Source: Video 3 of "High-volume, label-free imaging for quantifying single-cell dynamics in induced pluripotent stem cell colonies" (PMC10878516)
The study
The authors film colonies of human induced pluripotent stem cells (iPSCs) in culture by phase contrast and train neural networks (U-Nets) to find nuclei and mitoses without a fluorescent label, so that single cells can be followed over time.

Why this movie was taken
It is a closer view of part of a larger tracked field (the caption says S1 Video; S2 Video is probably meant). No drug treatment is mentioned. The cells are probably the WTC-11-derived line with mEGFP-tagged histone H2B, but the caption does not say so. Single panel: grey is Zernike phase contrast (10x objective); coloured marks are nuclei found and tracked by software. Colour is only an identity label: one tracked cell should keep its colour from frame to frame. It is not a fluorescent signal, and software marks can be wrong. The printed clock (h:min) runs from 00:00 to 19:58; images were typically taken every 2 min. Scale bar 100 µm.

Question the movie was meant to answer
How do individual cells and their colonies behave over time, and how well do the software marks follow single nuclei?

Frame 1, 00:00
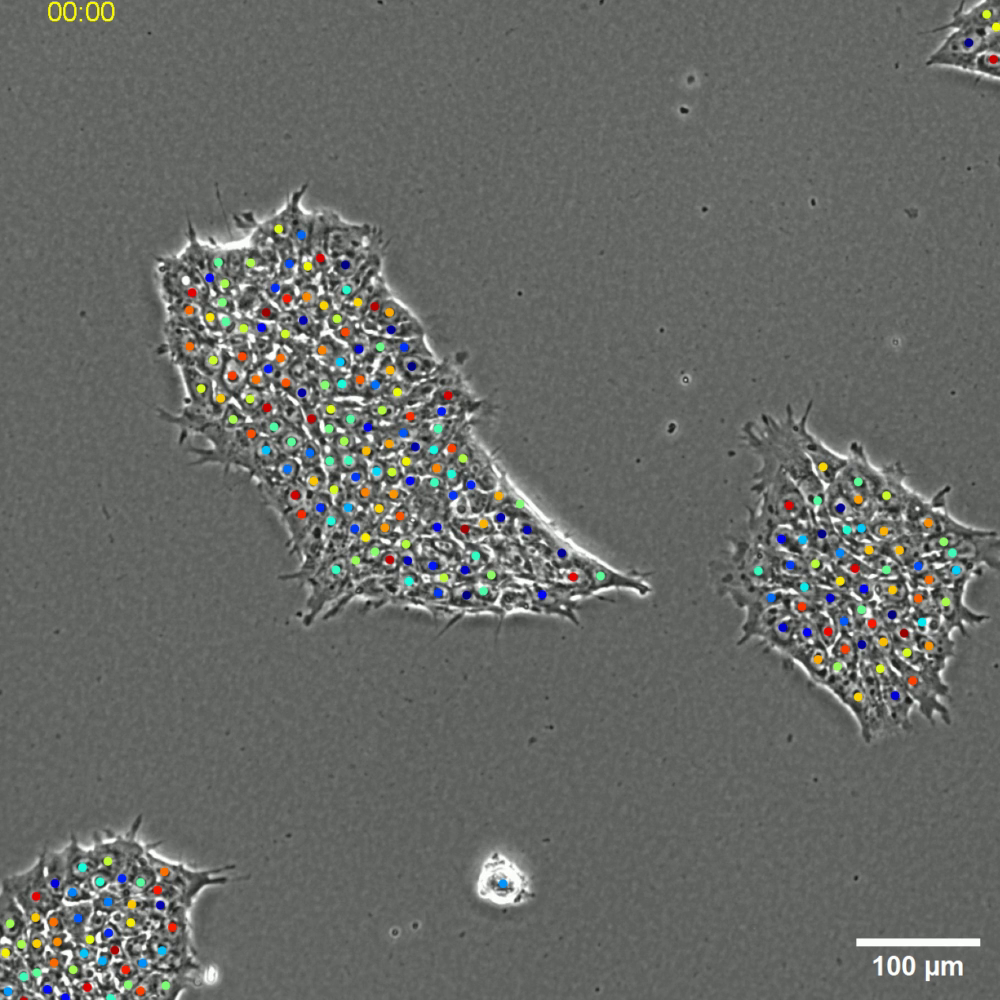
Human iPSCs grow as epithelial sheets: E-cadherin junctions couple neighbouring cells through their actomyosin, while integrins grip the coated dish. In culture generally, these cells divide about once a day or faster, helped by a naturally short G1 (PMC5720591), and round up for mitosis, so colonies expand mainly by division while edge cells spread, pull and retract. Nearly 20 hours of filming, probably about one cell cycle or more, should show how divisions and neighbour movements add up to changes in colony size, shape and position, and whether label-free tracking can keep hold of each nucleus.

At the start, the cells are already attached and cohesive. One large elongated colony, a more compact neighbour and two colonies cut off by the field edge are separated by bare substrate. Inside, nuclei sit roughly 15-20 µm apart, and bright phase seams mark the tightly apposed cell borders. Edge cells extend thin spikes, either filopodia or retraction fibres, which one frame cannot distinguish. The large colony's smooth edges run between pointed corners and draw out into a tapered tip, suggesting contractile tension held at a few adhesions; other human pluripotent colonies are ringed by large edge adhesions joined by contractile actin bundles (PMC6802214). A bright, compact cell or tiny clump sits alone, poorly spread. Most visible nuclei carry one mark, though a few nucleus-like profiles near the tapered end appear unmarked.

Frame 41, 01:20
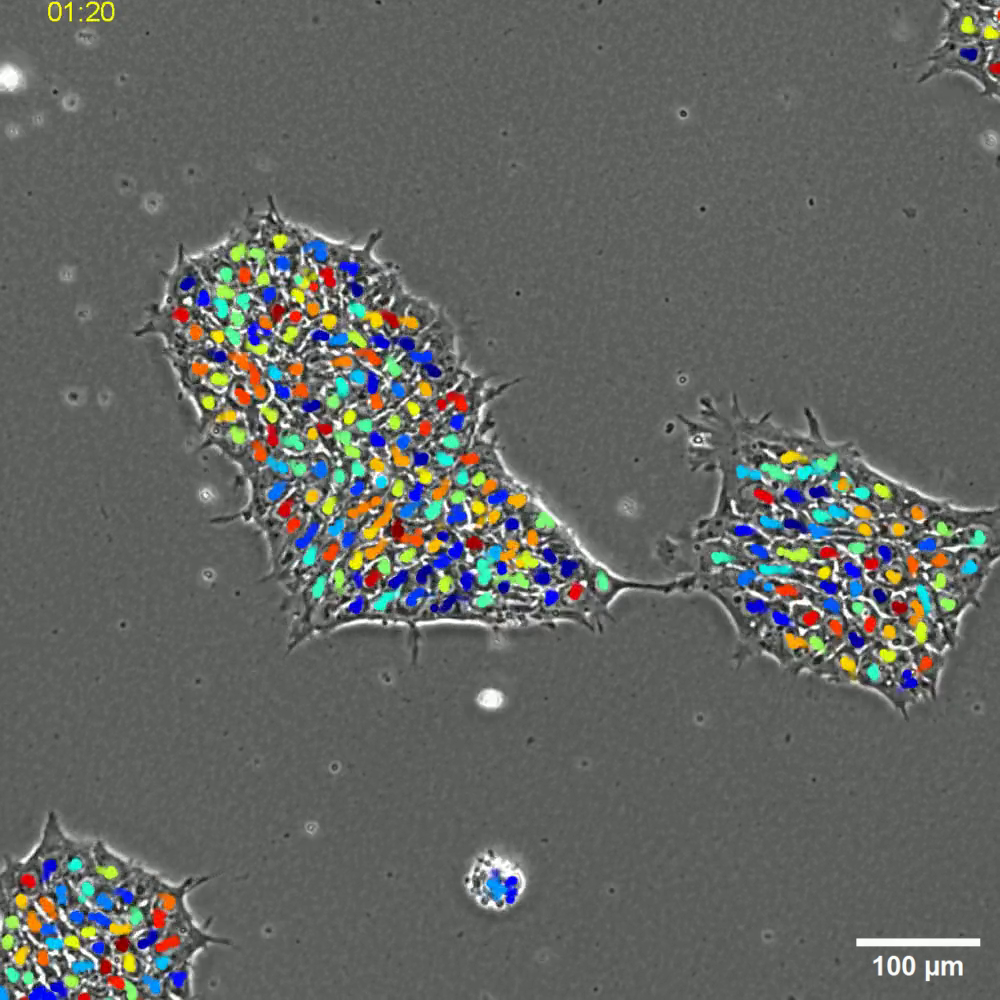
The two central colonies have made contact, and it is the compact one that closes the last of the gap. The large colony's tapered tip lengthens by about 25 µm into a thin strand by 00:34, then shortens by roughly 15 µm and stalls, while the nucleus nearest it barely moves. That fits a searching protrusion from an edge cell whose body stays put. From about 01:08 the compact colony's facing edge spreads a thin, ruffled lamella some 35 µm forward, which reaches the waiting tip by about 01:16. Nuclei on that side shift about 20-30 µm toward the large colony, while its far lower end retracts, so its cells probably crawl forward as actomyosin and junctions pull followers along. Cadherin adhesion could now join the strand, but contact alone does not prove a mechanical bond.

The large colony rounds off its upper corner and bows its lower edge smoothly, consistent with shifting edge tension and adhesion. Marks that were dots are now elongated, probably recent paths rather than nuclear outlines, so their larger area does not mean growth or division. The isolated clump stays poorly spread and knobbly, perhaps blebbing; its multiple marks do not establish division.

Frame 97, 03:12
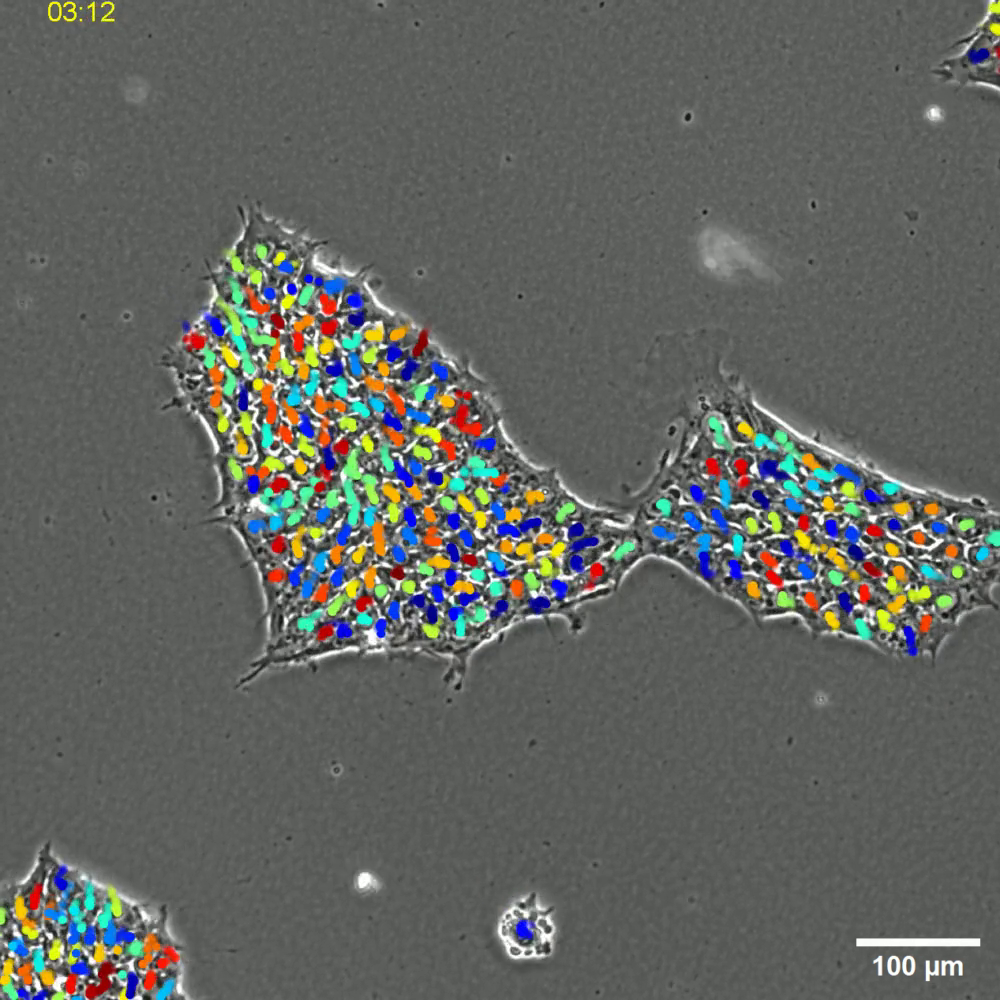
The two colonies now behave as one mechanically joined tissue. Their thin strand shortens, then becomes a broad bridge, while the nuclei facing each other across it close from roughly 95 to 30 µm apart. Cells advance from both sides, which argues against simple retraction of one protrusion. Actomyosin contraction through new cadherin junctions, helped by crawling edge cells, probably does this. The compact colony lengthens and loses its lower corner, but spreads a thin lamella at its upper front, so adhesion is being redistributed.

The large colony's upper-left corner first extends, then retracts about 30 µm within some 20 minutes around 02:30. Nearby tracks then become long, parallel streaks pointing inward, supporting the reading of marks as recent paths. Such abrupt, collective movement suggests that adhesions failed and stored tension recoiled, while the lower-left corner kept spreading. The isolated clump rounds up, then becomes knobbly again, probably blebbing; its fate remains uncertain.

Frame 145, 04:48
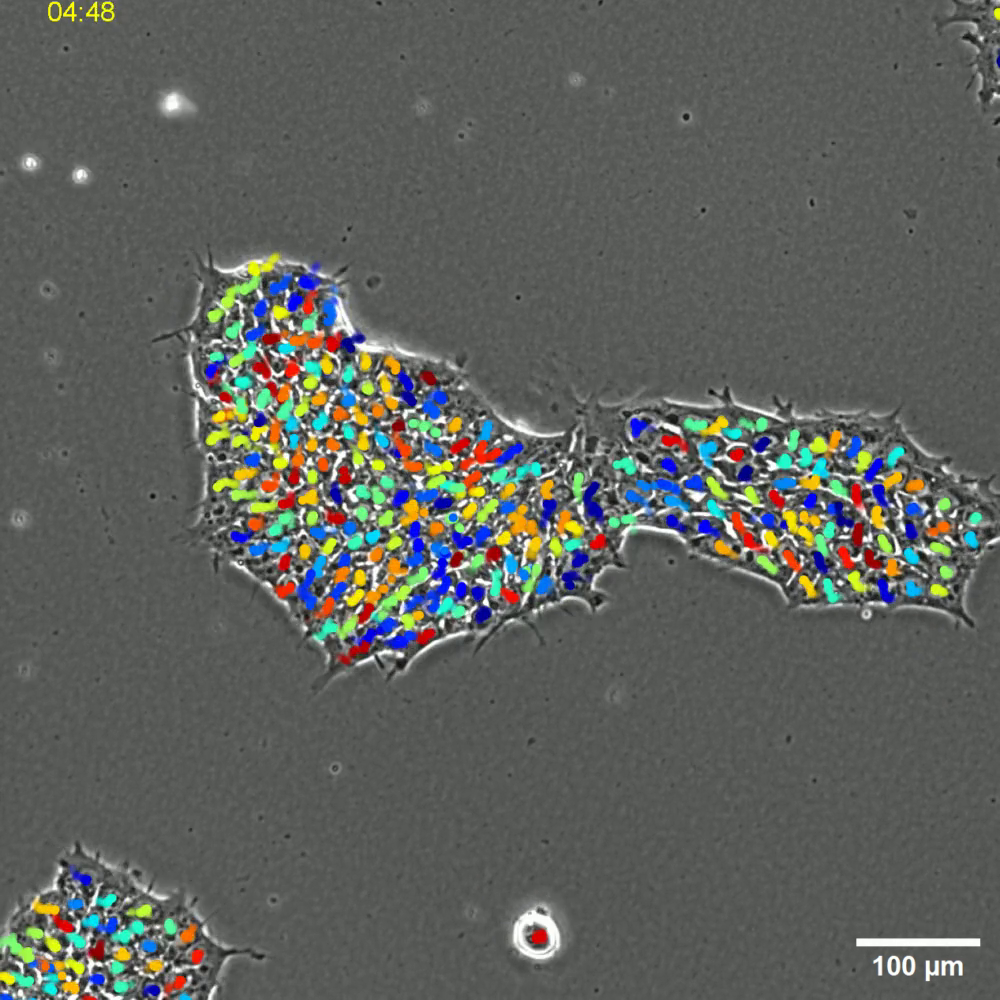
The fused tissue is turning its bridge into continuous epithelium while giving up ground elsewhere. The neck widens from about 30 to 100 µm, mainly because the smaller colony's upper front spreads a spiky lamella toward its partner, and marked nuclei now occupy the junction. Edge cells probably crawl into the concave corner and extend cadherin contact along it, although the sparsely marked strip at the upper side suggests incomplete merging.

The large colony's upper-right flank pulls inward around 04:16, leaving a notch with a bright, probably thickened edge. Paths trail onto bare substrate there, strengthening their reading as recent history. Its lower-left corner, which had been spreading, retracts roughly 25 µm after 04:32 as nearby nuclei streak toward the interior. Again, local adhesion failure and contractile recoil fit best, while the left edge bulges outward.

The isolated clump alternates between smooth and knobbly, which favours reversible blebbing over one mitotic rounding; its changing mark suggests lost identity.

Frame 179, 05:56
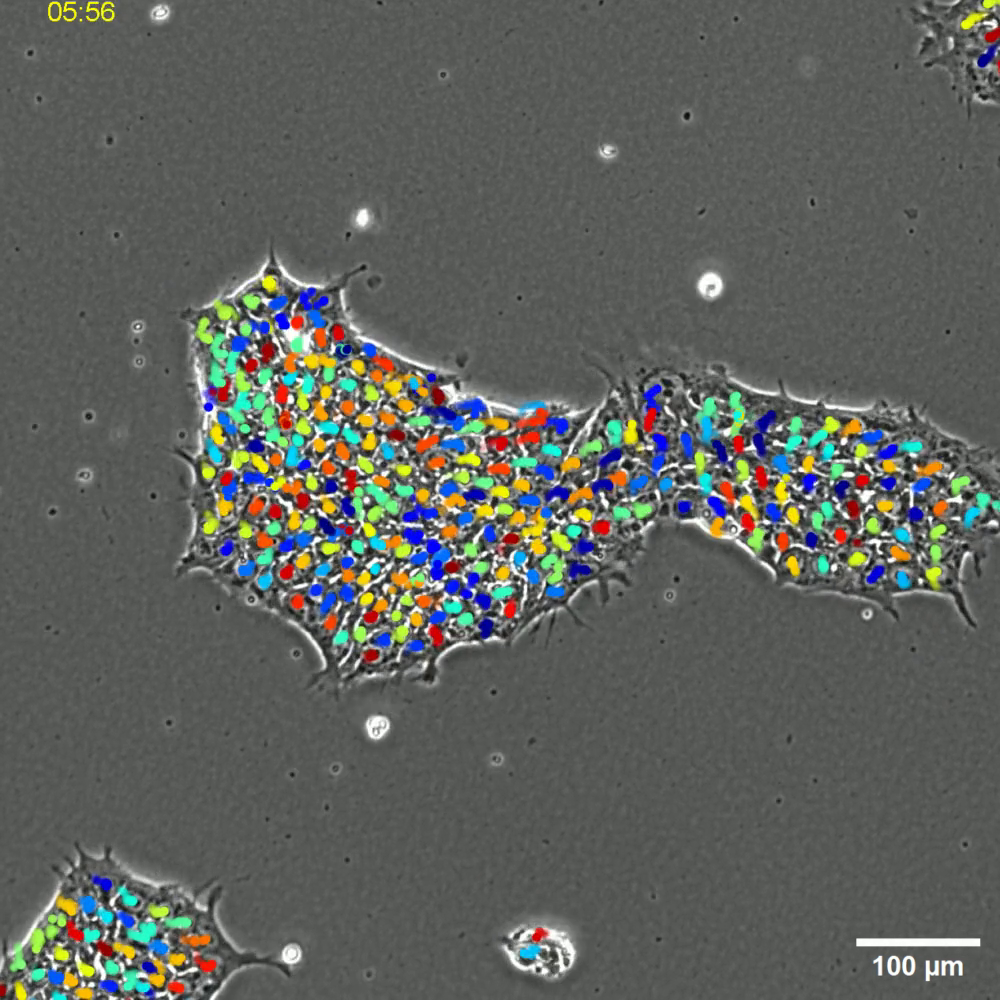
The fused tissue is filling in its joint, and most of its interior is settling. By about 05:10 a thin lamella fans across the upper concave corner. Nuclei there leave long paths aimed at the neck, and marked nuclei move into the strip that looked incompletely merged. On the lower side, the larger colony's cells advance about 30 µm into the notch. Edge crawling pulled along by cadherin-coupled neighbours would explain this. The gain is only partly held: after 05:44 the upper edge snaps back roughly 15-20 µm to a bright, taut arc, leaving paths across it, while the smaller colony's front keeps spreading outward.

Elsewhere, paths shorten to dots, so the earlier recoil has largely relaxed. The larger colony trades its upper-left corner for a lower, pointed one and re-extends its lower-left side, so it is exchanging anchor points.

The isolated clump finally flattens into a spiky, wider patch, showing that it was viable and could still attach. Its two marks, present since about 05:22, could reflect division or two cells already there.

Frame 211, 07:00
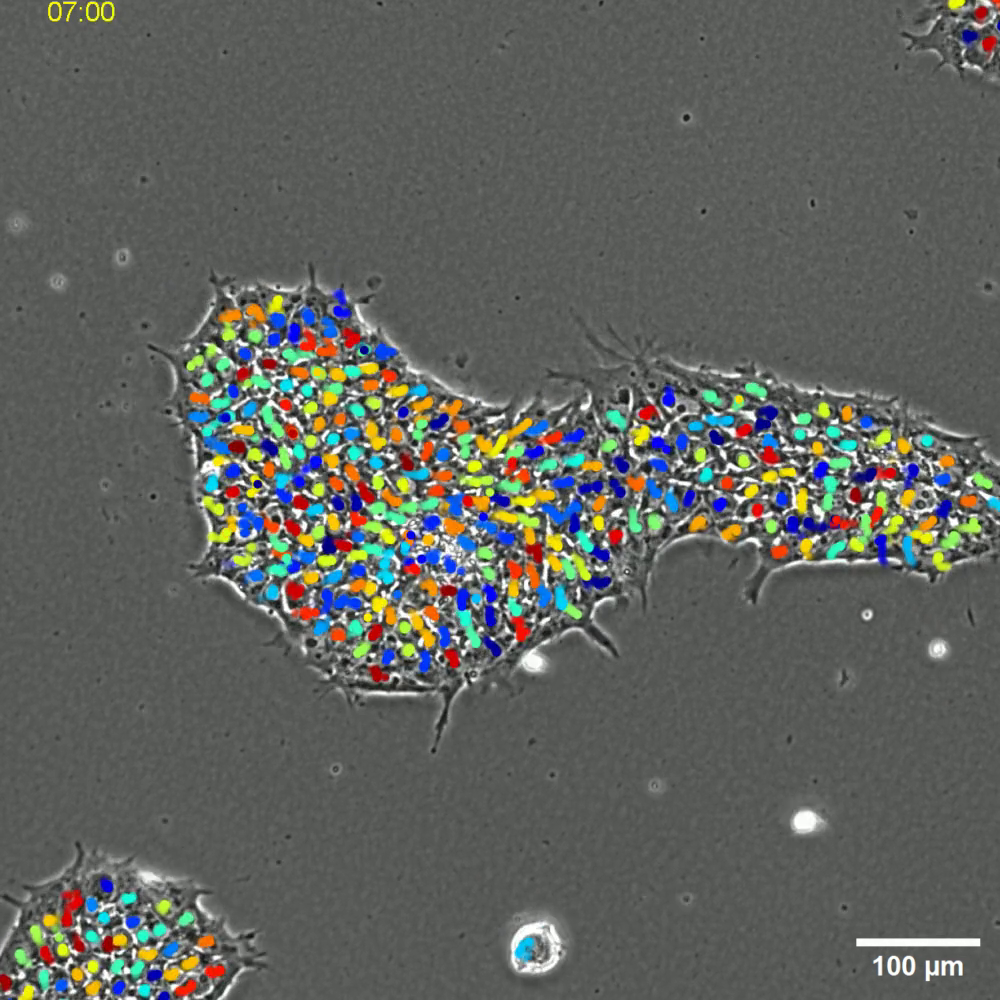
The fused tissue is consolidating its joint while a disturbance appears inside the larger colony. The lower edge beside the neck begins bright and taut, then thins and relaxes from about 06:18 as cells spread into the concavity, broadening the junction to roughly 140 µm. Above it, the snapped-back arc smooths by 06:28, then becomes spiky by 07:00, so its cells have probably resumed protruding. Together, this suggests that tension is being shared through a thicker epithelial bridge. The larger colony's lower right side also advances roughly 20 µm, with elongated paths nearby, while its upper apex flattens.

From about 06:18, a bright, granular patch develops among its central-lower cells and persists. Dying or extruded cells, or crowding and piling up, could explain it; small marks there may be false detections.

The isolated clump's attachment proves reversible: it rounds up by 06:18, and between about 06:40 and 06:54 it becomes a bilobed pair with a dark body in each bright lobe, before one outline encloses it again. It therefore probably holds at least two cell bodies although one mark remains. The end of a division could look the same, but no clear metaphase precedes it.

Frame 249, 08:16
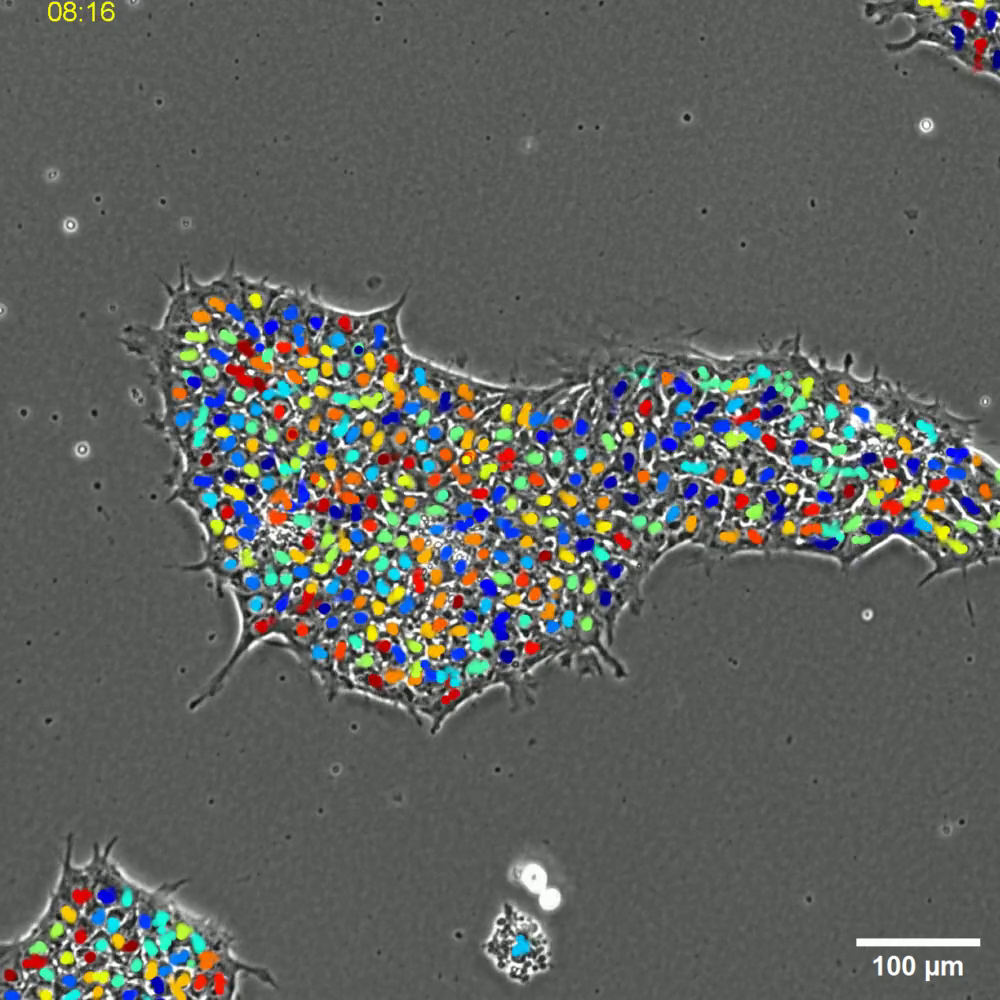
The larger colony is spreading outward and moving its anchor points, while its interior quiets. Its upper-left edge advances about 25-30 µm, and a pointed corner emerges on its upper-right flank from about 07:38, so the upper lobe broadens both ways. From about 07:50 the lower-left corner draws out into a tapered process reaching onto previously bare substrate. That makes it a protrusion rather than a retraction fibre, and the concave edges beside it suggest that its tip bears load. Paths across the interior shorten to dots, so cells there move less even as the rim remodels. At the neck, the upper edge gains about 15 µm, and its seams align into long streaks, probably under tension.

Division adds cells meanwhile. Near the lower right rim one mark becomes two that move apart between about 07:32 and 07:46, and the authors' mitosis classifier (S1 Video) calls this cell mitotic from about 07:16 and a daughter pair by 07:32. Both daughters keep their mother's identity.

The granular patch dims slightly but persists; a second appears at the left by 08:16, too late to interpret.

The isolated clump turns knobbly again by 07:12 with one mark. Since it had looked bilobed, that single mark cannot exclude two cells or a division; persistent blebbing may mean it is dying.

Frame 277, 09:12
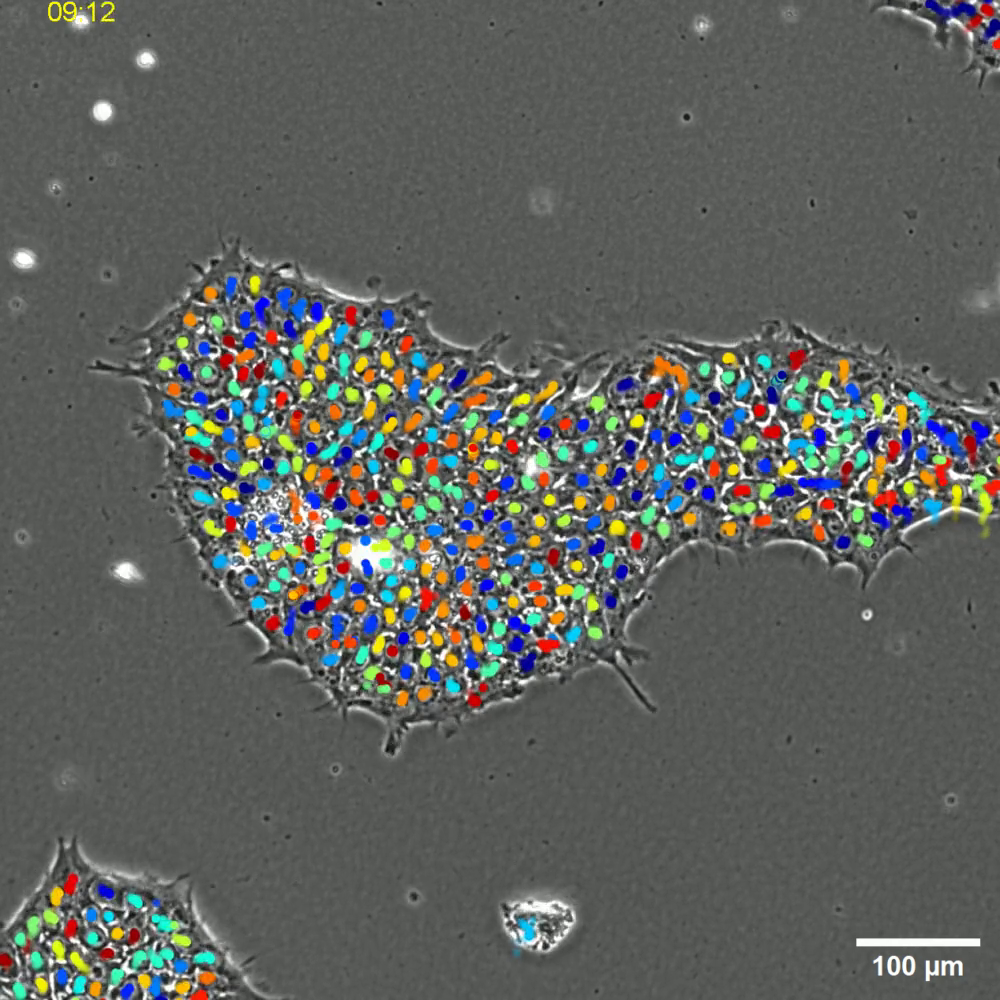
The fused tissue keeps spreading along its upper side and swaps anchors elsewhere. The neck's smooth, taut upper arc becomes spiky lamellae about 20 µm further out, and nearby paths elongate toward it, so whole cells are probably crawling into the concavity, not just protruding. The lower-left process shortens from about 08:34 and is gone by 08:44. The nucleus at its base hardly moves while the sheet fills in beside it, which suggests tip release without the earlier large-scale recoil. Around 09:02-09:12 a straight process extends about 35 µm at the lower right.

Near the field edge, the smaller colony's arm shifts sideways at nearly constant width: its lower edge withdraws about 40 µm, leaving paths on bare substrate, as its upper edge advances. A wider view of the same culture (S2 Video) shows the arm's hidden end bridging to another colony over this hour, so pull from beyond the field may contribute.

The left granular patch enlarges while the central one fades, so such disturbances can be local and transient. The intense body over the larger colony at 09:12 appeared abruptly, probably floating past.

The isolated clump becomes angular and flatter, probably reattaching, which weakens my suggestion that it was dying.

